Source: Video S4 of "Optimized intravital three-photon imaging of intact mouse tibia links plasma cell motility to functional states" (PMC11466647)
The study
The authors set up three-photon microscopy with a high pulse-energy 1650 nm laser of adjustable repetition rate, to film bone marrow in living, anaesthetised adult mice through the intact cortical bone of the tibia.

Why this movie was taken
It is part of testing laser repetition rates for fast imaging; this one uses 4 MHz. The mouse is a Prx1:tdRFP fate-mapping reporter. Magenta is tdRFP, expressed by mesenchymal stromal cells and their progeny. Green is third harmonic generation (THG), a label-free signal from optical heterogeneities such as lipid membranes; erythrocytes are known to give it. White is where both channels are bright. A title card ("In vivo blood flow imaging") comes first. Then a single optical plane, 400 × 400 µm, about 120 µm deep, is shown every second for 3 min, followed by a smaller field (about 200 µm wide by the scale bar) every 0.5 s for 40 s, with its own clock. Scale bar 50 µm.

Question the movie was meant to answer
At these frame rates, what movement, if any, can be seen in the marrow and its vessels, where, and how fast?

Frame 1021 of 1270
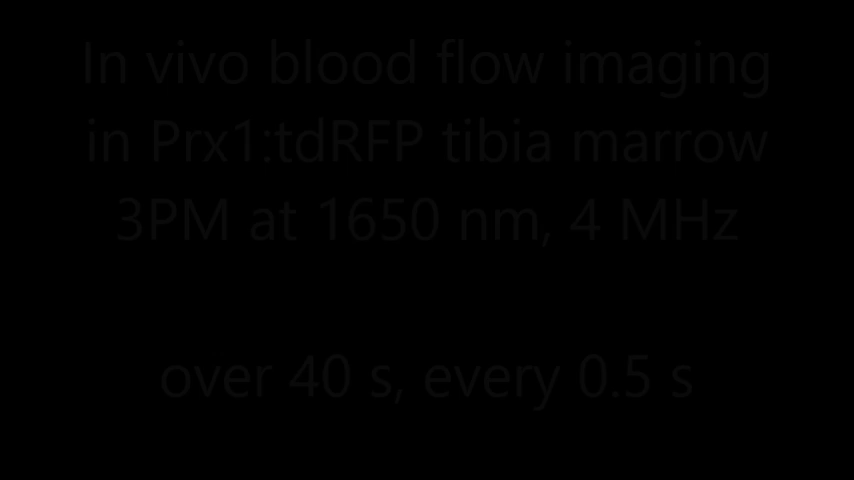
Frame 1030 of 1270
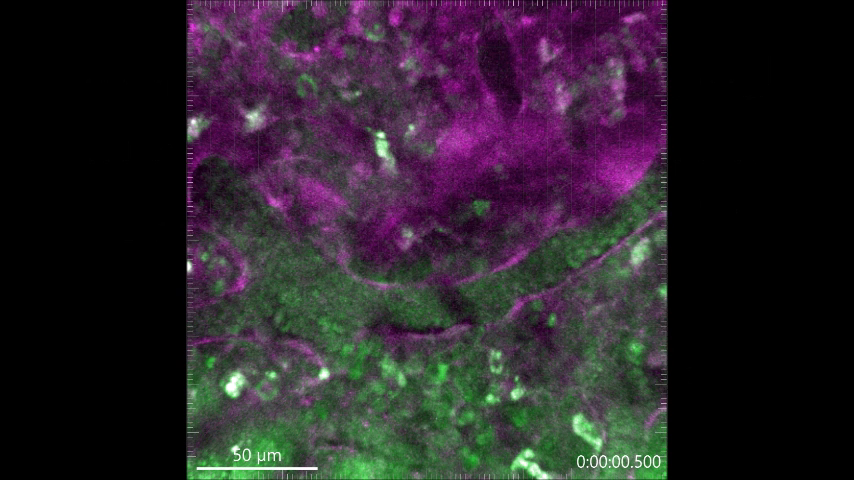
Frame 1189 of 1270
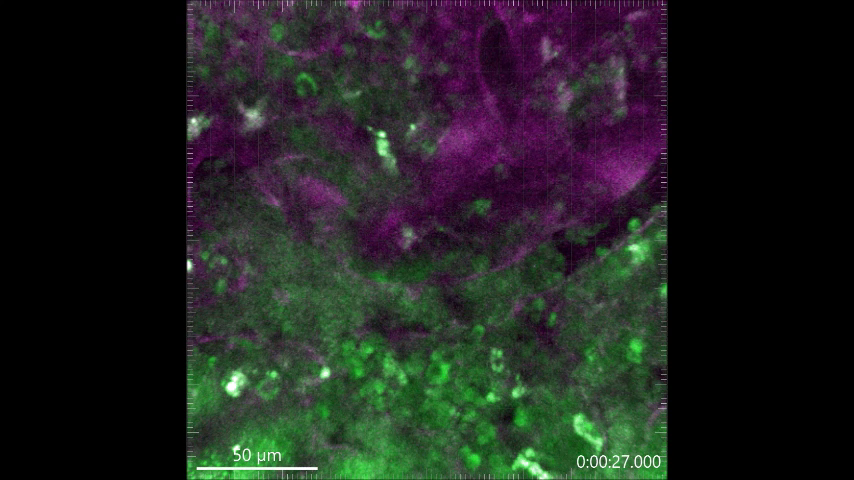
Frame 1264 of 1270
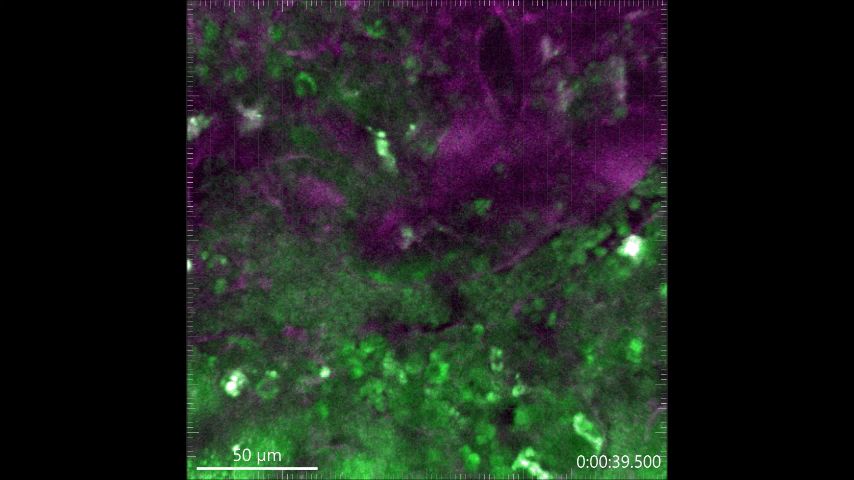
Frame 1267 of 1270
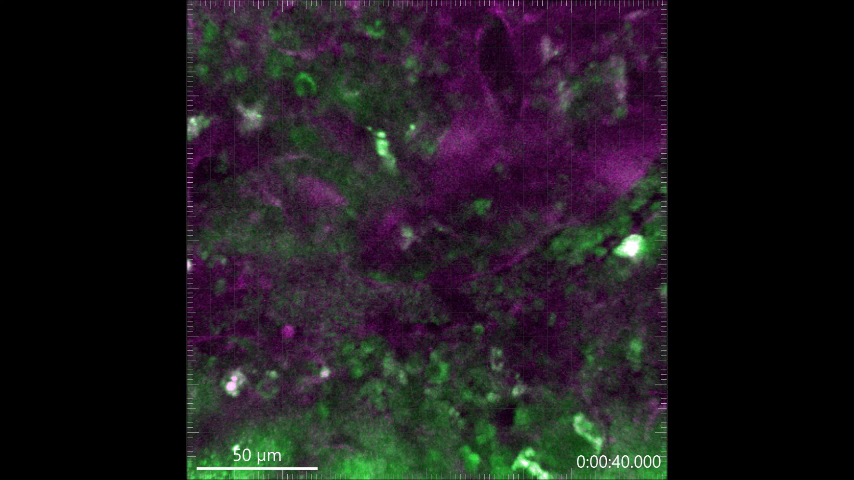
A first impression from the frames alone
One perivascular cell brightens to saturation, and the bright area spreads and shifts a few micrometres toward the vessel wall. The frames show this cell as one of several moderately bright cells until about 16-22 s. It is brighter at 27-28 s, nearly white at 34 s, and saturated at 39.5-40 s. By eye, its bright centre ends a few micrometres nearer the lumen than at the start and its bright area is wider, so the wall side of the cell is involved. Neighbouring bright cells do not follow, which argues against focus drift, gain or laser power. Inference: an absorber-rich cell, such as an iron- or pigment-laden macrophage, may enter runaway absorption with heating, new fluorescent products or microbubble formation. Biological alternatives are a macrophage taking up an erythrocyte, or a bright cell moving into the plane there. If light-induced, it would mark a cell-specific damage threshold for three-photon marrow imaging.

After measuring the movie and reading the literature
Tiny marrow spots flare up under fast imaging
During fast, zoomed-in laser imaging of living mouse bone marrow, one cell beside a blood vessel flared from a spot of about 2 square micrometres until it saturated both colour channels, and two similar spots lit up in the paper's companion movie; local laser damage is the likeliest cause but was not tested.

What cannot be settled comes first: there is no z-stack, light-off interval, power series, spectrum or raw data, so light as the cause is an inference.

The observation itself is sound. In the half-second part of Video S4, one cell outside a sinusoid wall is ordinary until about 19 s. A spot of about 2 µm² then brightens in both channels and expands to 57 µm², saturating by the end. None of 81 other bright objects follows; their median THG ratio is 1.00, and drift is under 0.4 px. The reported shift toward the vessel is mostly uneven growth, about 2 µm. In the last frame THG falls from the flare's scan rows downward and recovers, which I read as detector overload.

The companion half-second series in Video S3, at 3 MHz and another site, has two spots at a sinusoid edge that rise from background in both channels. Patch ratios in the tdRFP channel are 7.5 and 3.1, against a median of 0.86 for 83 comparators. Together that makes three flares in two of two half-second movies. In the 1 Hz wide series none of the three matched positions rises, although focus depth may differ.

Several results go the other way. The upper S3 spot moves about 4 µm, so a moving object is possible there. S3 shows no detector drop, and one of its 83 comparators also doubles in the tdRFP channel. Three slow risers in the wide S3 series are ambiguous. Supplemental Figure 7c, five stills from another half-second series lasting 360 frames, shows no obvious vessel-edge flare, though its field may be wider. An exponential fit is no better than a linear one in THG.

I therefore put local light-induced damage at about 70%. A bright object entering the plane is the main rival, at about 14%. Cell identity, iron or pigment, and the emitting product are untested.

The passages and figures I examined do not report these flares. The paper warns about 4 MHz and found no damage by histology, using stacks every 30 s at 3 MHz. The general effect is known: Galli and colleagues proposed rising endogenous fluorescence as a marker of multiphoton damage. What is left as new is a small case, three perivascular flares in marrow under 1650 nm three-photon imaging. It is a caution about method, not a finding about marrow biology.

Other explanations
1. A bright cell or granule moving into the plane, about 14%. For: no z-stack; upper S3 spot moves about 4 µm; S3 lateral drift up to 0.9 px; in S3 no cell is plain at the start. Against: S4 flare starts inside an already visible cell and expands; 3 flares only in half-second series.
2. Macrophage taking up an erythrocyte, about 5%. For: perivascular, blood cells adjacent. Against: erythrocytes in S4 are far dimmer and almost absent in the tdRFP channel.
3. Local axial shift, about 4%. Against: lateral drift under 0.4 px in S4 and unchanged neighbours; local axial shift is untested.
4. Physiological autofluorescence rise, about 6%. Against: small origin, saturation; not directly tested.
5. Gain, power or display change, about 1%. Against: comparator THG medians 1.00 (n=81) and 0.98 (n=83).

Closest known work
Nearest, opened: PMC4208781 (Galli 2014): rising endogenous fluorescence under repeated multiphoton scanning as a photodamage marker, mostly brain, also in vivo; discusses lipid photo-oxidation, carbon particles and late bubbles. Same: signal rise during scanning. Differs: picosecond two-photon, other tissue. Left as new: 3 isolated perivascular flares in marrow at 1650 nm three-photon, at 3 and 4 MHz.
Opened: PMC10939229: photodamage-monitored label-free imaging at 1030 nm, citing Galli; not marrow.
Not opened: PMC5517475 (abstract), power feedback for signal bursts; PMC5256077 (listing), heme iron in macrophages.

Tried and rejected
Exponential runaway: not shown. Whole-cell migration in S4: not supported. Gain or power change: rejected. Detector drop in S3: looked for, absent. Three slow risers in the S3 wide series (15-19 MAD) have no compact sharp onset; ambiguous, and they weaken the claim that brightening is confined to zoomed series. S3 object (573,212) rises then falls; not counted. Two blood cells stay by the wall for several seconds from about 24-26 s, but during a plasma gap and slow flow; cannot be tied to damage. Early detector scans missed the cell or gave undefined values and were repeated.

